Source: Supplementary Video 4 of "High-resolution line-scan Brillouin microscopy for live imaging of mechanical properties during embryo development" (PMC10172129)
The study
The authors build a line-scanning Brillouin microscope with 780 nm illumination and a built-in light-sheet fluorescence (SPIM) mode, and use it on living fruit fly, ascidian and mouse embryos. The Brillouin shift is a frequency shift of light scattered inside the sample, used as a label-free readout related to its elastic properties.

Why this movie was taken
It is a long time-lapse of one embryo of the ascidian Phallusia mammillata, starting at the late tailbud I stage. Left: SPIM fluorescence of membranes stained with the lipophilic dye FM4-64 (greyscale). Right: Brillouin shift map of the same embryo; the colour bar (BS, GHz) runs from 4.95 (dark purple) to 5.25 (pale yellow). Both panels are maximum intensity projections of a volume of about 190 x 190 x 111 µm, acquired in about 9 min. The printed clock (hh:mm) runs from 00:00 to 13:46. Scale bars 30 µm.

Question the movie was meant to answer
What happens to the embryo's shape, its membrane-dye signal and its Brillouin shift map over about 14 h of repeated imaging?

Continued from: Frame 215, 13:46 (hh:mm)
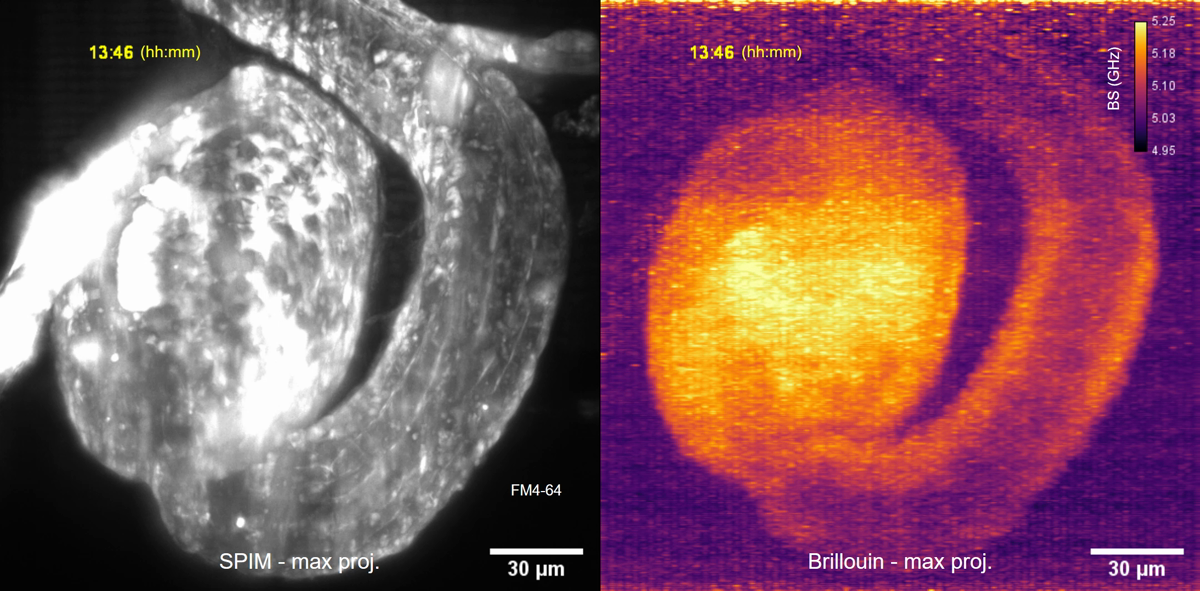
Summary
The tailbud embryo combines a rounded trunk, whose core is probably yolky endoderm, with a tail that ascidians generally build from a notochord rod flanked by muscle. From 00:00 to 07:22 the tail uncurled and parts of it straightened, fastest between 01:28 and 02:27, as expected when the tail elongates and relaxes at late tailbud (PMC8718802); rotation may contribute. The tail's Brillouin shift was even at first. Its axis then fell gradually, from about 5.18 GHz to 5.14 at 07:22 and 5.09 at 13:46, while the flanks fell much less. A single section of the same embryo (Supplementary Video 3) shows why: a low-shift, unstained pocket opens in the tail at 06:53, is joined by a second, and becomes one cavity from 09:50, about 24 µm wide by 13:46. These are very probably notochord lumens. Between 07:52 and 08:21 the trunk moved 40–50 µm and folded against the tail as FM4-64 brightened, probably because fresh dye was added and disturbed the sample. The slit then reopened to about 17 µm. From 10:49 the dye outlined rounded cells inside the trunk. The trunk core kept the highest shift throughout.

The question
The movie answers this largely. The embryo's shape changes from a curled tail (00:00) to a more open one (03:26, 07:52), then to a folded body that slowly reopens (10:19, 13:46). FM4-64 outlines are clear at 00:00, dim by about a quarter by 07:52, and brighten from 08:21; the medium then dims while trunk and tail take up dye. The Brillouin ranking of core, tail and medium persists, while the tail gains a low-shift axis that deepens for seven hours. Jumps in the Brillouin map at 09:20 and 10:49, and the stripe at 07:52, are slips of sample or scan. Continued lumen growth argues that development went on, but without an unimaged sibling neither normal timing nor absence of photodamage is shown, and density as well as stiffness affects the shift.

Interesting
The tail's low-shift axis is probably a notochord inflating with fluid between denser or stiffer muscle. Confidence is high that a cavity forms and moderately high that it is notochord. Single planes registered to notochord and muscle reporters, with refractive index measured, would test it.

The section also shows a second low-shift cavity growing deep in the trunk after the fold. It could be anterior notochord, gut or brain; confidence in any one is low. Reporters for these tissues would decide.

The rounded cells from 10:49 are inside the trunk and similar outlines were there at 00:00, so they are probably resident cells, perhaps mesenchyme, bathed in dye. Whether the epidermis leaks is unknown. An impermeant dextran and a cell-death dye, compared with unimaged siblings, would distinguish natural cavities from damage.

